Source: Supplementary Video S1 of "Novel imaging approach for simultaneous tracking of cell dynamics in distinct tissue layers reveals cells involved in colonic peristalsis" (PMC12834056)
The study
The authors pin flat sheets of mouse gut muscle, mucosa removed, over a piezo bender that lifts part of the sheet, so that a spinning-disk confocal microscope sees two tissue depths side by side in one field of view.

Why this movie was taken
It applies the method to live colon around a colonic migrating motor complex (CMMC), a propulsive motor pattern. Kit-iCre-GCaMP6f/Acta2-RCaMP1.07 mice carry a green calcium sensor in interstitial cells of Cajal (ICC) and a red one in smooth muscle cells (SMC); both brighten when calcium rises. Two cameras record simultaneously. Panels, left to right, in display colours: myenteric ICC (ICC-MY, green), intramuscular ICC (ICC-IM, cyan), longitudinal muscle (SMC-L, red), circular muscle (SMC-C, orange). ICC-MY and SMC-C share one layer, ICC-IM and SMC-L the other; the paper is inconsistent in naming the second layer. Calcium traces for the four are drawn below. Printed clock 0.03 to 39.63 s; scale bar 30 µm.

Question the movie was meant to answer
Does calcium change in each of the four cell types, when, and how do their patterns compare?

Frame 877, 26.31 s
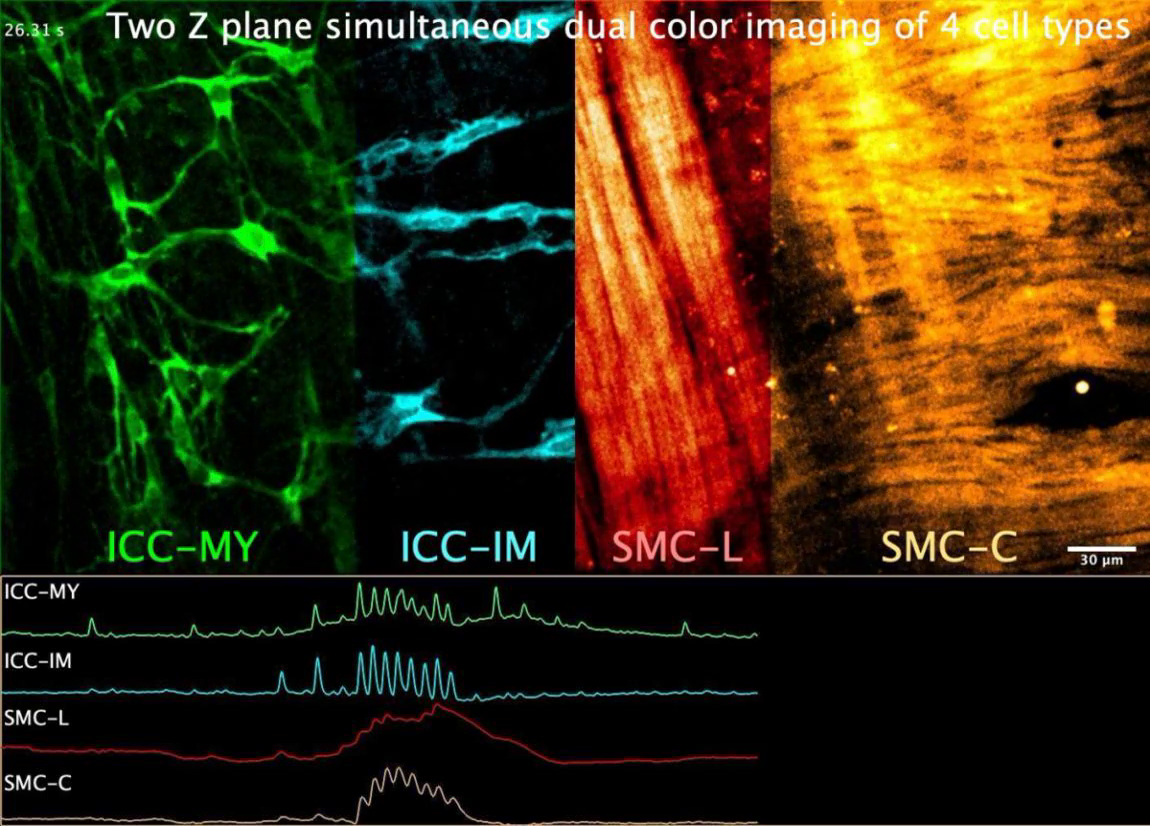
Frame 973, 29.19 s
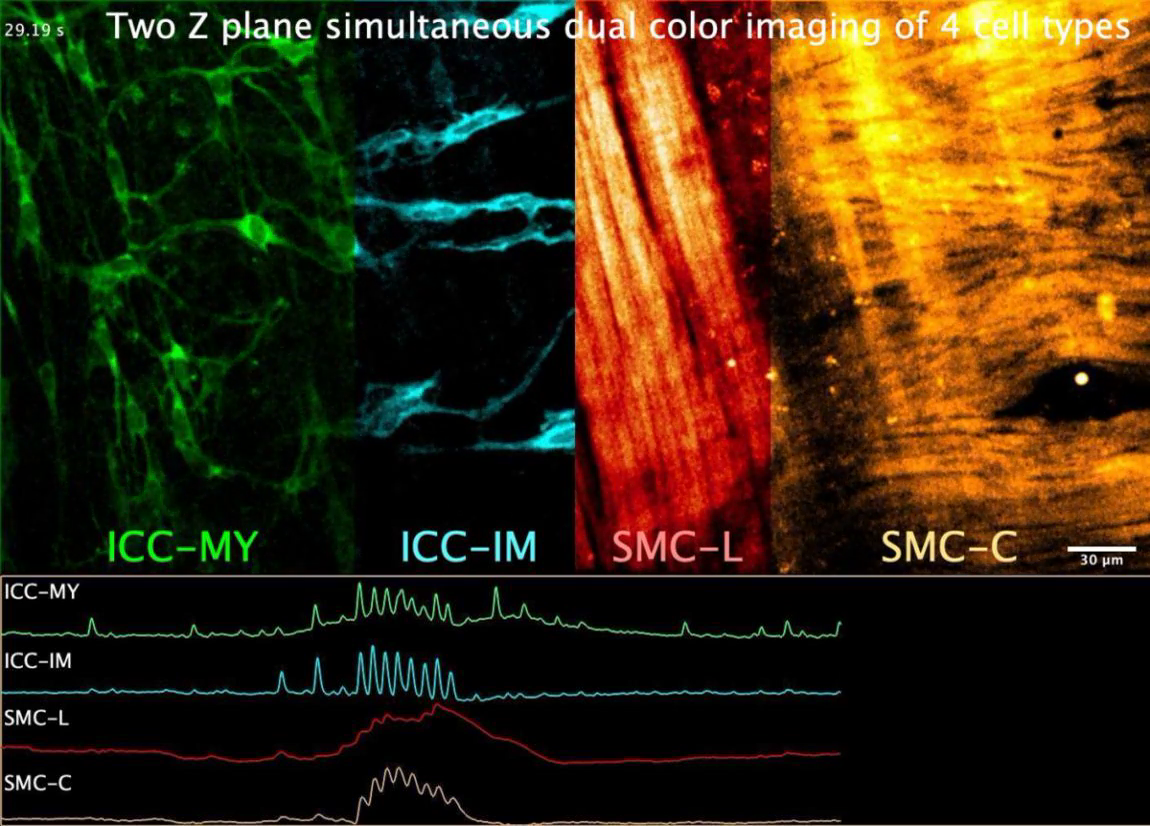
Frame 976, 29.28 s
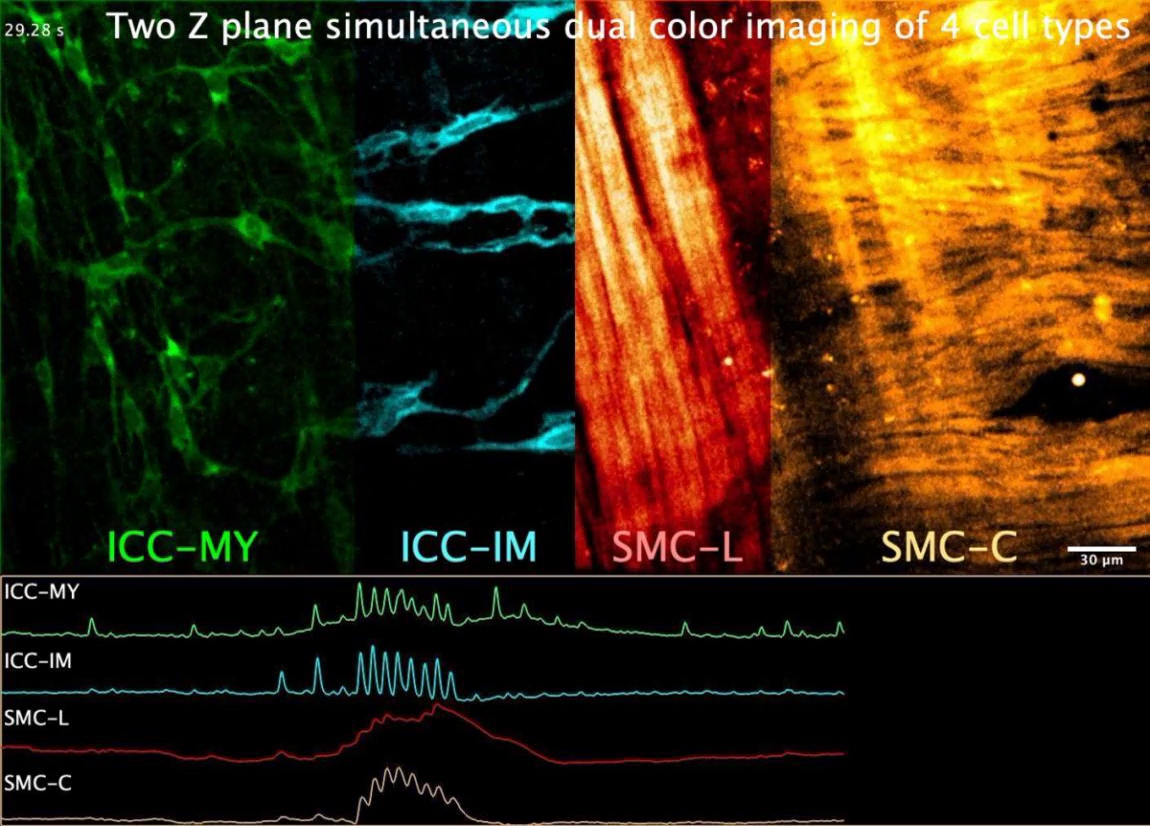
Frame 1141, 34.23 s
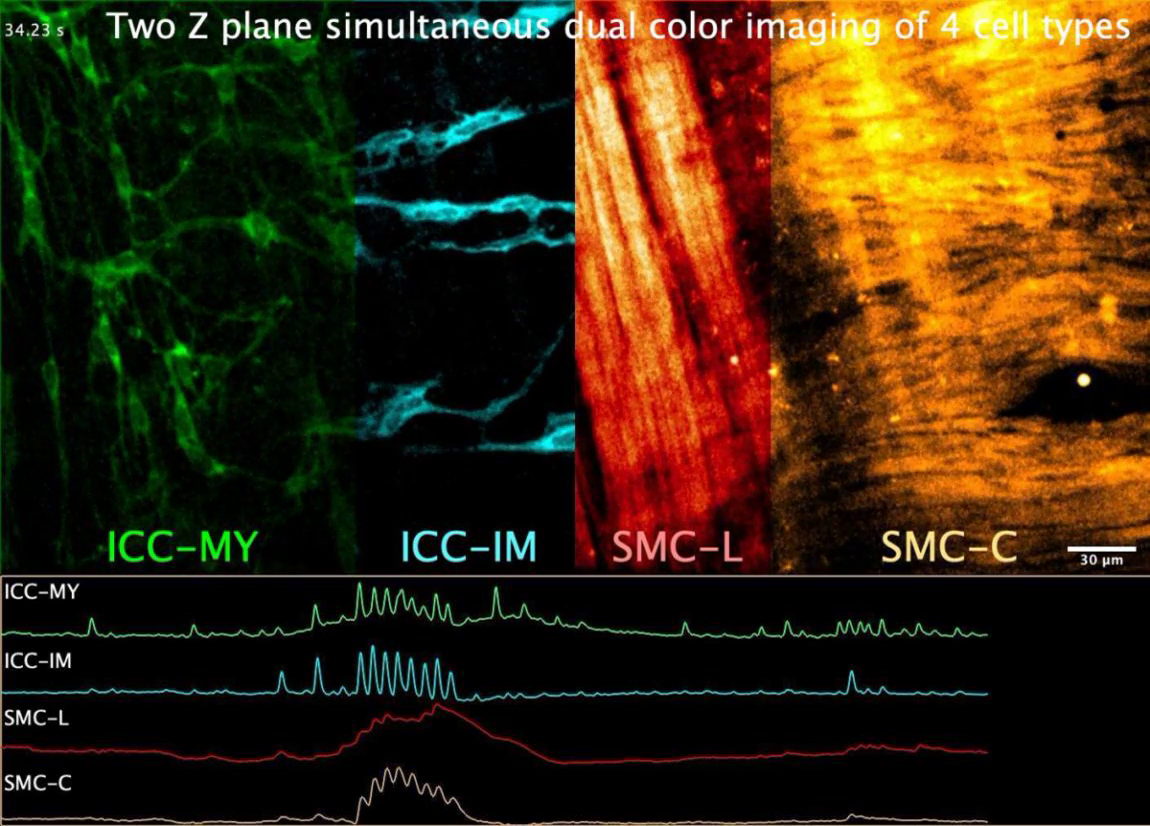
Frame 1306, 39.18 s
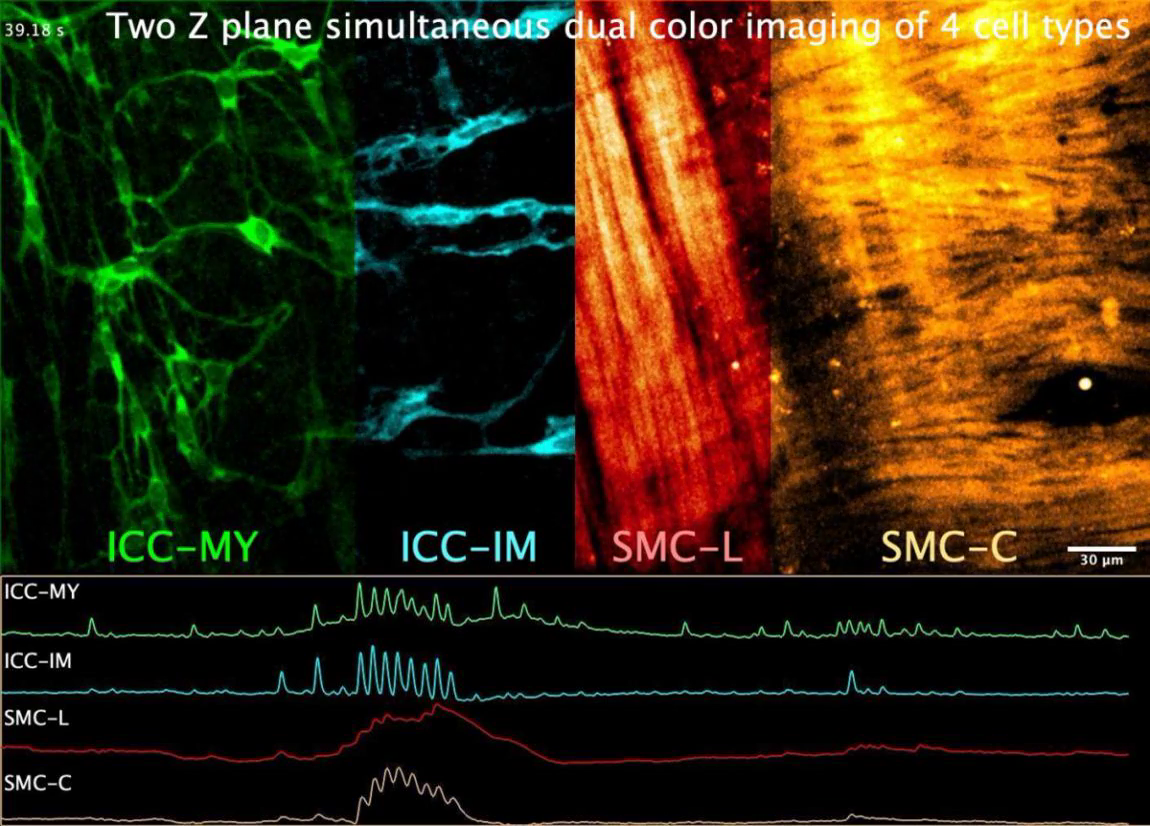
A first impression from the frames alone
Network-wide ICC-MY calcium flashes reach longitudinal muscle only on some occasions. Seen: per the notes, ICC-MY flashes at 27.2 and 33.6 s were followed by longitudinal RCaMP rises of about 18% and 9%. Comparable or fuller flashes at 23.7, 26.3, 34.6 and 39.1 s left muscle unchanged, while a weak flash at 7.3 s came with a rise of about 14%. Established: ICC calcium opens Ano1 and depolarizes coupled muscle, so large flashes would be expected to have some effect. Inference: ICC-MY calcium is not sufficient here. Motor neurons may sometimes recruit ICC-MY and longitudinal muscle together, or coupling and muscle excitability may be gated by inhibitory tone.

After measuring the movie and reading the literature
Pacemaker-cell flashes only sometimes reach longitudinal gut muscle
In one mouse colon recording, only 6 of 21 calcium flashes in the pacemaker-cell network came with a clear brightening of the nearby longitudinal muscle, and flash size or extent did not detectably tell which; the cause is untested.

The cause of what follows is untested: no nerve block, drug, voltage record or second preparation exists for this experiment, and everything here comes from one field in one movie.

Interstitial cells of Cajal in the myenteric plane (ICC-MY) are usually described as driving the muscle coupled to them, and this paper says that when ICC-MY flash, calcium signals appear in smooth muscle. For longitudinal muscle outside the motor complex, that holds only sometimes. Of 21 flashes, 6 come with a clear muscle rise, 14 do not, and one (35.94 s) is borderline. The muscle step is 6.0-10.3% in the six and at most 1.2% in the fourteen, against a noise maximum of 1.8%. Of seven large flashes only one is linked; the other six light 60-69% of the web's pixels. Linked rises spread along muscle bundles. Flash amplitude, extent and location do not detectably separate the groups, though six positives give little power.

The two tissues are nevertheless related. With onsets picked by rule, 7 of 7 muscle onsets lie near an ICC-MY peak, against 2.2 by chance (p = 0.0014; 4 of 4 and p = 0.010 before the splice). So a flash usually accompanies a muscle rise, but is not enough for one.

Several measurements limit this. Corrected for baseline slope, noise reaches 3.7% and a few unlinked flashes score 3.0-3.5%, so small, slow rises are not excluded. Later tissue movement and ICC-IM activity do not distinguish linked flashes; the circular muscle difference weakens to p 0.066 without one event. At 29.28 s all panels jump about 5 pixels as the muscle steps up, so that event was dropped; printed traces stop matching the frames there, and the figure's time bar disagrees with the movie clock.

Half-rise times differ by 0.06 s or less in either order, below the sampling interval. Motor neurons recruiting both cells, inhibitory tone gating the muscle, or a trigger outside the field would all fit. Nitrergic tone is known here but is thought to act on ICC calcium, which is intact.

The nearest paper opened, on submucosal ICC in the same mouse line, reports ICC leading and pacing muscle. What is left as new is the event-by-event count for ICC-MY and longitudinal muscle. Figure 5 plots the mismatch without stating it; Figure 4, the graphical abstract, Table 2 and Table S1 do not address it. The most relevant earlier study could not be opened. The finding narrows a sentence in the paper, no more.

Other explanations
1. Response scales with flash size or extent. Against: rho 0.17 and 0.16; the largest flash after the complex (34.59 s, 64%, extent 0.69) has no muscle step. For: the largest flash of all (3.09 s, 83%) is linked, and a weak dependence cannot be excluded with 6 positives. 7%.
2. Every flash has a small rise. Against: steps separate into 6.0-10.3% and 1.9% or less; the aligned mean of five large unlinked flashes does not rise. For: falling baselines could hide up to about 3.5% at 34.59 and 37.47 s; subthreshold depolarization is invisible to RCaMP. A small response everywhere: 15%; one large enough to remove the all-or-little difference: 3%.
3. Motion, focus or bleed-through. Against: registered; rises follow bundles and decay slowly; equally bright green flashes leave red unchanged. 3%.
4. Splice. True for 29.28 s, dropped. 18.66 s also has a raised jump, in the excluded period. None comparable at 27.2, 33.6 or 36.75 s. The link also holds before the splice, on only 4 onsets.
5. A particular ICC subset drives muscle. Against: left-edge cells flash at 27.75, 34.6 and 39.1 s without muscle and hardly at 36.75 s with it. Cells outside the field untested. 5%.
6. Imaged ICC and muscle are not local partners. Partly against: SMC-L moves with ICC-MY (x slope 1.03, r 0.999), SMC-C and ICC-IM less (0.78, 0.86), suggesting one side of the field. Against my reading: the paper's own legend and Figs 4B and 5A put them in different layers. External trigger open, 20%.
7. Simple refractoriness. Against: 3.81 s succeeds 0.7 s after 3.09 s, while 23.7, 26.3, 34.6 and 39.1 s fail after longer gaps. 5%.

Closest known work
Nearest opened: PMC7806270 (passages read). Same reporter mouse, dual-colour ICC and SMC calcium in colon; submucosal ICC precede and pace adjacent SMCs (latency to displacement 180 ms from ICC, 120 ms from SMC); in a few instances the delay was not resolved, attributed to pacemaking outside the field. Differs: other ICC class, coupling reported as close.
PMC12834056 (source, opened): same recording; reports SMC signals with ICC-MY flashes, not the failures.
PMC6416298 (passages read): nitrergic tonic inhibition through ICC, calcium imaged in ICC-IM; offers a gate, and in the passages read no ICC-MY to longitudinal muscle comparison.
PMC8355373 (passages read): pulsatile excitatory and inhibitory neural input to colonic muscle; no ICC calcium in those passages.
PMC4639702 (passages read): enteric neuron and glia imaging; cites Bayguinov 2010b.
PMC3008851 (Bayguinov 2010b, ICC-MY calcium during the murine CMMC): attempted, not in the open collection. It may already describe this.
Left as new, among what I could open: an event-by-event count of ICC-MY flashes with and without a longitudinal muscle signal.

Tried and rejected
Unregistered panel means were replaced by registered ones. Pixelwise search for an ICC subset predicting muscle rises was moderate and unstable (max r 0.78 early at the left hub, 0.55 late elsewhere). ICC-IM activity (p 0.62) and later tissue displacement (p 0.27) do not separate linked from unlinked flashes, so the muscle rises are not confirmed by movement. The first coincidence test (6 of 6, p = 0.00035) used onsets picked by eye and ignored event clustering; the rule-based circular-shift test replaces it with a weaker p of 0.0014. Slope-corrected amplitude was too noisy to settle rises below about 3.7%. Printed traces were not used as evidence: extraction failed where curves overlap and they do not match frames after 29.3 s. The 9.5 s rise is left out of the 21 as run-up to the complex, and the 29.1-29.5 s flashes for the splice. Checks failed with code errors.

